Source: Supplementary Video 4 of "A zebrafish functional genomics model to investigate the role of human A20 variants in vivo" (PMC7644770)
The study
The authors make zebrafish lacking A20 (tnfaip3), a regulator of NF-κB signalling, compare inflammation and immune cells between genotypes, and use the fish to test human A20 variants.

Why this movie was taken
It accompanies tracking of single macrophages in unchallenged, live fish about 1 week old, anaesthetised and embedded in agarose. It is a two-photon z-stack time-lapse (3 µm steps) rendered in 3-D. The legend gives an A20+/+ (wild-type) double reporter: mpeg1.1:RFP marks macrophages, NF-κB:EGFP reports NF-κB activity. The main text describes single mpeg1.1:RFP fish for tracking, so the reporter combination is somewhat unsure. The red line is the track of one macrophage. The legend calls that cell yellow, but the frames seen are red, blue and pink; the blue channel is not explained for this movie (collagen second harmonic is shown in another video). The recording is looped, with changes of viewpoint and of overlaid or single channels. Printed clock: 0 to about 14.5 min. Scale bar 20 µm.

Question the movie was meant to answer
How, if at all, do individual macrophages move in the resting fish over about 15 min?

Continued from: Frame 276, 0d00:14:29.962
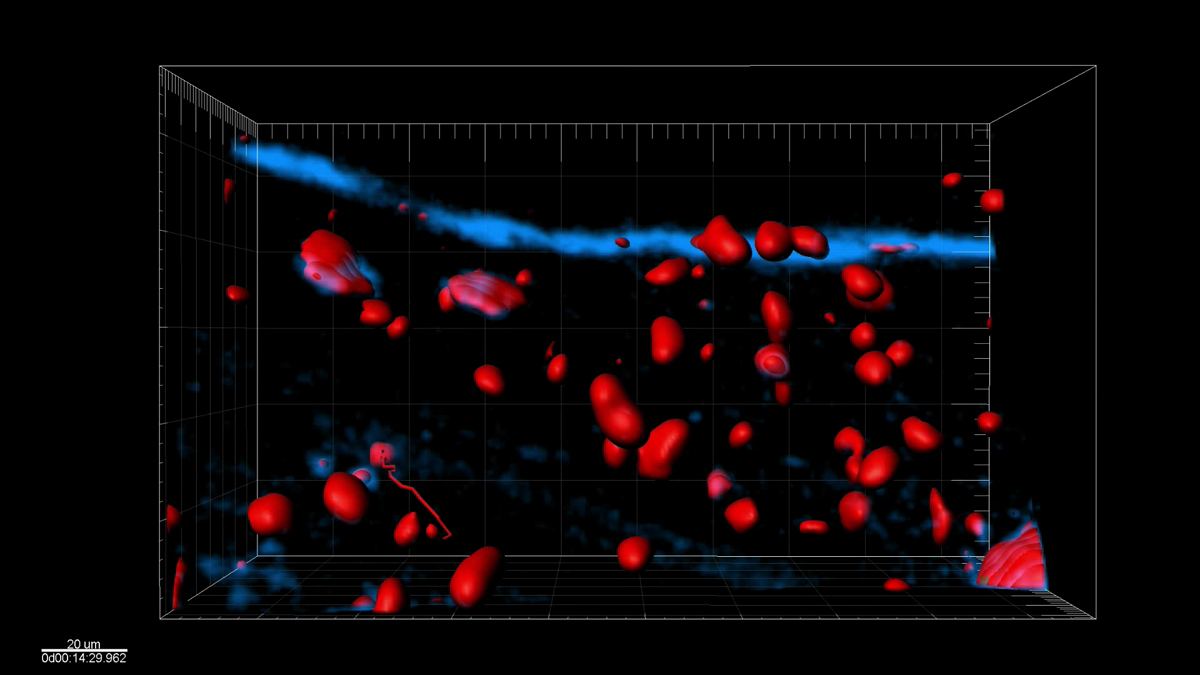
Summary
Resting macrophages in this wild-type larva patrol in two ways: most probe from fixed sites, and a few crawl. The tracked macrophage set off within the first 1.5 min, nearly reached the bend by 3 min, paused there until about 5 min, moved onto the kinked leg by 6 min, halted again, took one short step between about 8 and 9 min, and stayed parked near its path's end from about 10 to 14.5 min. A deep macrophage moved its bulk along its own process between 4.5 and 6.5 min, then drew in its tail. Others extended and withdrew protrusions within 30–90 s, and the group at the collagen-like sheet kept its place. Leukocyte crawling is known to combine protrusions at the front with myosin contraction of the rear (PMC9869768); neither is labelled here. In the first 90 s the whole field shifted together by about 3–5 µm, opposite to the tracked cell. Some apparent splitting and joining came from the computed surfaces. Pigment and similar structures look bright in several channels in the companion whole-fish video, so double-signal bodies may not be NF-κB-active cells. The tracked cell shows no clear second signal here, although the legend calls it double positive. The movie says nothing secure about NF-κB activity.

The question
Partly answered. Single macrophages do move at rest, but intermittently and unequally. The tracked cell ended about 25 µm from its start, averaging nearly 2 µm/min but reaching roughly 7 µm in its fastest minute. The 0 and 14.5 min frames nearly match in viewpoint, but they also show the tissue has moved: the double-signal pair shifted about 6 µm, some deeper macrophages 15–20 µm and one end of the sheet about 10 µm the other way. Because the pair went against the tracked cell, the cell's travel relative to it is nearer 28 µm, so drift did not produce the path. The 3 and 10.5 min frames are the cleaner test, with about 12 µm of travel against 2–3 µm for the pair. Small net shifts of other cells cannot be trusted without drift correction. Only one cell has a drawn track, in one fish, so the movie cannot give the proportion of movers, typical speed or any effect of A20.

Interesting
1. The deep macrophage extends a thin process before its body follows by 11–15 µm, passing through a dumbbell shape. This could be squeezing through a tissue gap. I am fairly confident of the transfer, not of its cause. Imaging nuclei, myosin and matrix together, with and without myosin inhibition, would test it.

2. The small macrophage returns onto the leg vacated by the tracked cell by about 8 min, then leaves it bare at 14.5 min. Cells may share a low-resistance route or respond to each other. Confidence is low, since depth is uncertain. Tracking many cells in three dimensions, with tissue drift removed, and comparing path reuse with chance would test it.

3. A macrophage lies against or over a small double-signal body from the start until 8 min, then withdraws its process within 30 s, leaving the body behind. This could be long inspection without engulfment. I am moderately sure of the withdrawal, unsure of contact. A membrane label, apoptosis marker and non-transgenic control would help identify the body and test contact.

